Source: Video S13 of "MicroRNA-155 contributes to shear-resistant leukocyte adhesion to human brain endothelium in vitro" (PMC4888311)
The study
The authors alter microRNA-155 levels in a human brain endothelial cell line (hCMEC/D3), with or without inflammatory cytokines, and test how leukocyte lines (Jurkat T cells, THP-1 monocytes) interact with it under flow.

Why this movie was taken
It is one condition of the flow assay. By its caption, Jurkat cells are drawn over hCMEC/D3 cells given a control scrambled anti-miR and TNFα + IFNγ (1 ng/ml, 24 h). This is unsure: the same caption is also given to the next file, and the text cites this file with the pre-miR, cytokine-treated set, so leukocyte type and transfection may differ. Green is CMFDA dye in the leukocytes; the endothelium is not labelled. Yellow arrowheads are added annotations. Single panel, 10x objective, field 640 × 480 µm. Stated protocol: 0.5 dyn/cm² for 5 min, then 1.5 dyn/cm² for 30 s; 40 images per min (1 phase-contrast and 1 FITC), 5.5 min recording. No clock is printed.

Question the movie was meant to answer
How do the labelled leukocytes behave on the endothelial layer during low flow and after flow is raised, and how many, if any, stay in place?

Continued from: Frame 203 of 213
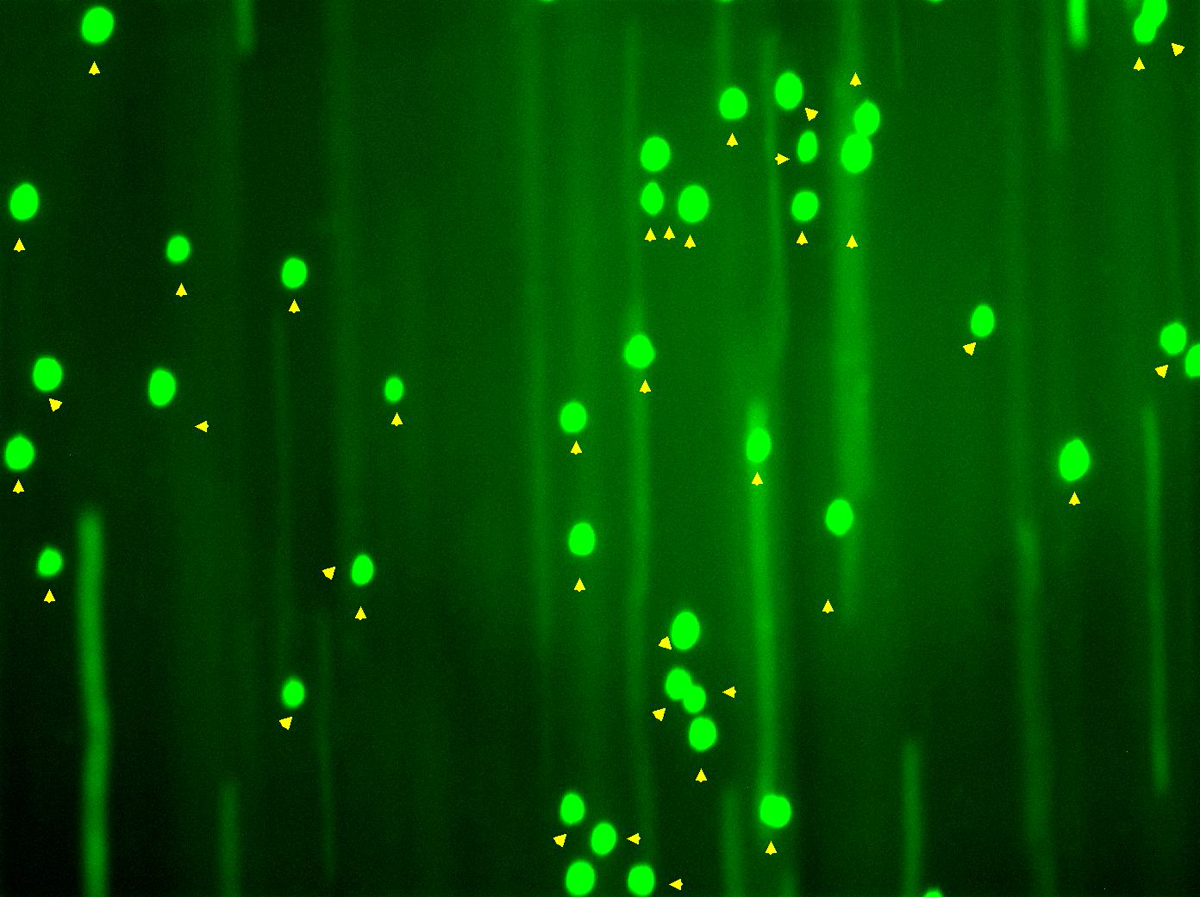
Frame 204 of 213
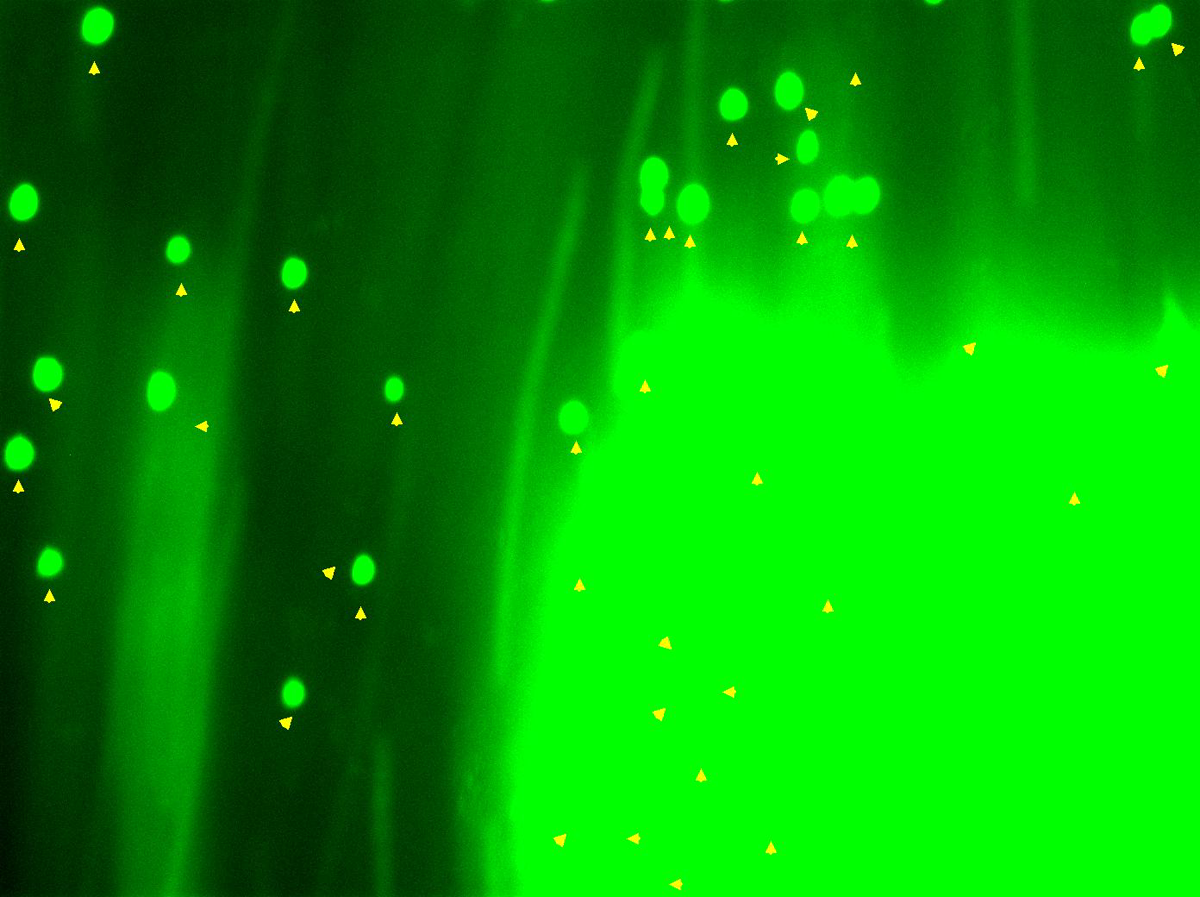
A large body has entered the channel and is disturbing flow over the adhesion zone. Within about 1.5 s, saturating CMFDA-channel signal has covered the lower right, probably from a dense clump of labelled leukocytes, or from an air bubble scattering light or carrying cells. Nearby streaks now curve away from it, so fluid is being diverted around an obstacle; this is not sudden mass capture by the endothelium.

About 23 held cells remain visible. Most have not moved, so their bonds withstand this brief disturbance. Weaker attachments yield: in the upper arrowhead group, two touching cells slid about 25 and 40 µm downstream and now sit side by side, while another moved about 12 µm against a held neighbour. Their bonds probably broke and re-formed under a transient or raised drag.

About 17 cells are hidden, so their fate is unknown. The obstacle makes local shear uncertain, so this is not a clean test of the 1.5 dyn/cm² step.

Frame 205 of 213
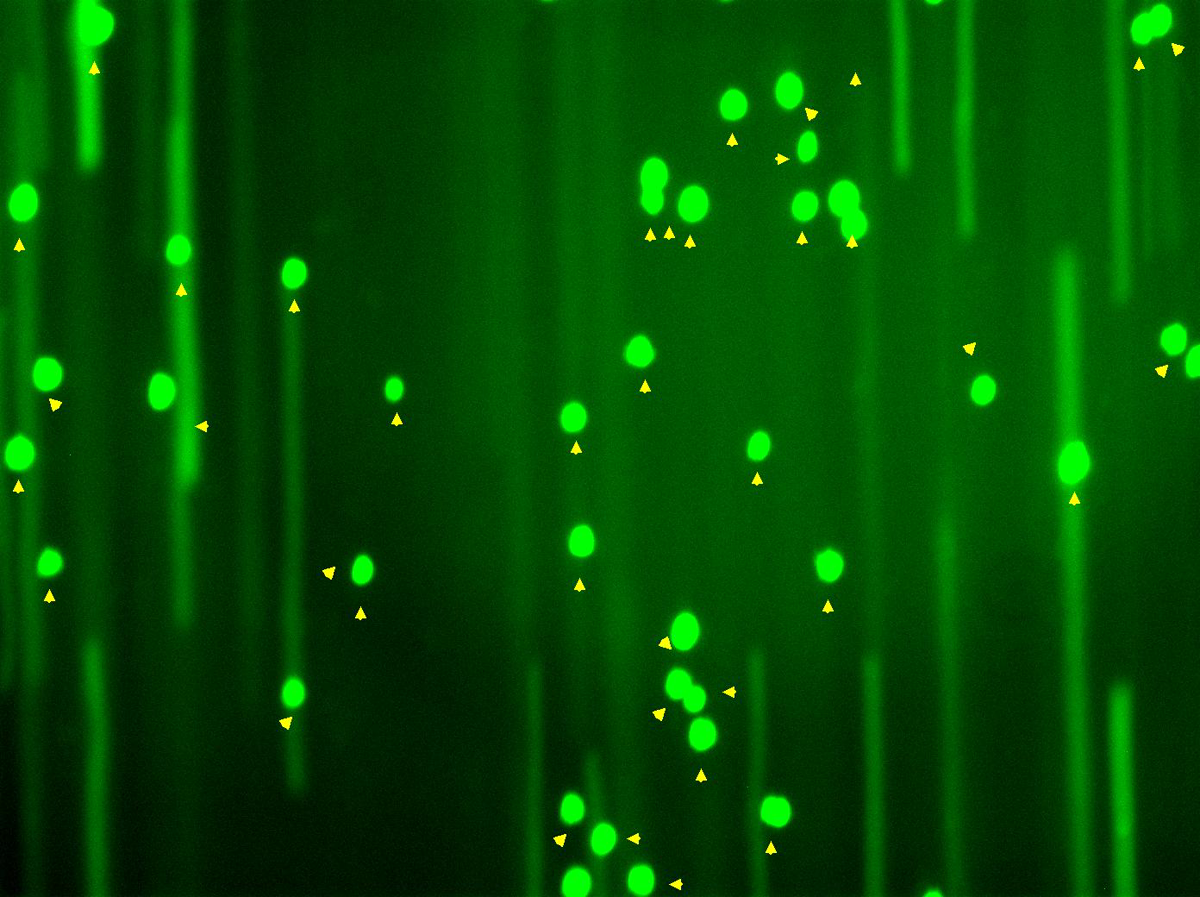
The large body has been swept out of view in about 1.5 s, and the endothelium has kept nearly every leukocyte. Most of the roughly 17 cells hidden a moment ago are back exactly where they were, bringing the total to about 40, so their adhesions survived its passage. Two were not so firm: a cell on the right, held for about two minutes before, now sits some 37 µm downstream, and one right of centre some 26 µm downstream. Both probably broke loose under a brief extra drag and were caught again, so long residence did not guarantee a fixed grip. Streaks of passing cells are straight and parallel again, showing that ordinary laminar flow has returned.

That rapid clearance shows the body was not anchored to the endothelium. A clump of labelled leukocytes passing above now seems more likely than a bubble touching the wall, whose moving air–liquid edge would probably have stripped many cells.

In the upper arrowhead group, one cell of the displaced pair slid a further 17 µm, from beside its partner to its downstream side, and still touches it. Its bonds are clearly weak, and one frame cannot say whether it is re-anchoring or on its way off.

This is past the planned time of the shear rise, but passing streaks are no longer than before, so shear is probably still low.

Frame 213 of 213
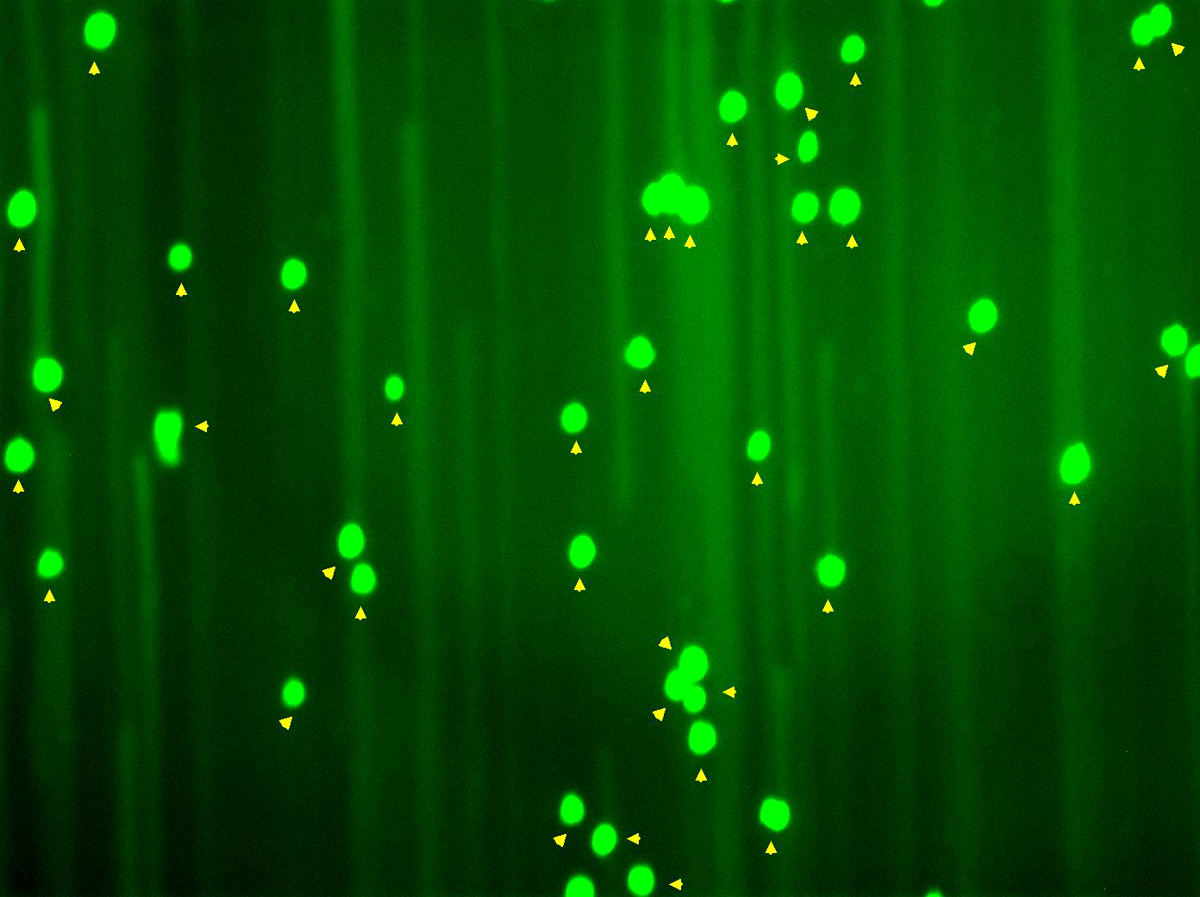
The endothelium ends the recording holding about 40 leukocytes, a steady total that hides exchange over these last 12 s or so. Three newcomers lodged: one in the upper arrowhead group, one on the right, and one just upstream of a held cell at left. The displaced pair's downstream cell released within about 1.5 s, and was probably the one re-caught some 140 µm downstream, where it crept on and was lost.

Several weakly attached cells vanished almost together as streaks turned beaded again, so pulsing drag probably broke their bonds. They were mostly arrivals of the last seconds, but they included the long-held cell on the right that had been dragged during the large body's passage; a newcomer now sits near its old place. Most established cells stayed, some creeping 3–6 µm; one slid about 16 µm into the lower-centre cluster, its bonds probably re-forming.

In the very last frame the passing cells draw out into fainter, longer streaks, which may be the rise to 1.5 dyn/cm². Every arrowhead now has a cell, so they mark the final adherent population, including arrivals only seconds old. If the step did occur, these cells are seen under it for one frame at most, so resistance to it is barely tested, and one movie of uncertain condition cannot reveal a microRNA-155 effect.

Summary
Inflamed brain endothelium (hCMEC/D3, unlabelled) captures CMFDA-labelled leukocytes, probably Jurkat cells, from flow. In other work, TNFα and IFNγ raise VCAM-1 and chemokines in these cells (PMC3849656), and leukocyte VLA-4 and LFA-1 bind VCAM-1 and ICAM-1; these molecules were not imaged here.

Times assume evenly spaced frames. The endothelium stays essentially bare for about 1.5 min, and at 1.7–2.2 min cells stream past without being held. The first lasting arrests come at about 2.6–2.9 min, as traffic rises. Held cells then number about 15 at 3.6 min, 20 at 3.9, 31 at 4.6 and 40 at 5.2. Many cells brake, slide or creep 10–45 µm downstream before stopping, probably as short-lived tethers give way to firmer integrin bonds; others leave within seconds. Established cells mostly stay and remain rounded.

At about 5.3 min a large body, probably a leukocyte clump, crosses the field within seconds. Nearly all held cells survive it, but a few are dragged 12–40 µm downstream. In the last 12 s arrivals and losses roughly balance, leaving about 40.

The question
The movie answers this partly. During low flow, most leukocytes pass by, while a growing minority brake and arrest (frames 111, 138, 153, 180). About 40 are in place at the end (frame 213), matching the 39 arrowheads, though some had arrived only seconds earlier. In a companion movie captioned as unstimulated endothelium with a control pre-miR, only four cells are marked despite heavy traffic, which fits cytokine-driven capture.

Behaviour after the flow increase is hardly shown. The planned step falls near frame 194, but streaks neither lengthen nor thin out there. Only frame 213 has fainter, longer streaks, a change also seen, more clearly, in the last frames of two companion movies; it may be the step, seen for one frame. A stimulated companion with the same caption as this file ends with 65 marked cells, but with single fields, unequal traffic and an uncertain condition here, the counts cannot show any effect of microRNA-155.

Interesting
1. Leukocytes sometimes end up touching others, as in the trio in the upper arrowhead group and the lower-centre cluster (frame 213). Held cells might slow or tether newcomers, or endothelial patches might be ligand-rich. The contacts are clear, but clustering beyond chance is not: about 8 cells have a neighbour within 20 µm, against about 4 expected from random placement, within its scatter. Pooling more fields, imaging VCAM-1 live and blocking leukocyte L-selectin or PSGL-1 would help.

2. Held cells creep a few micrometres downstream, and some slide further and stop again. Bonds may break at the rear and re-form ahead. Motion is well supported; mechanism is a guess. Tracking with VLA-4 or LFA-1 blockade, or integrin activation by Mn²⁺, could test it.

3. Several weakly attached cells left almost together as streaks turned beaded, while most older arrests held. Pulsing drag may select for mature adhesions, but age is not everything: one cell held for about two minutes was dragged some 37 µm as the large body passed and was then among those lost. Confidence is moderate, since few cells left and flow was not measured. Controlled pulses with a pressure sensor, scoring detachment against time since arrest and recent displacement, would test this.

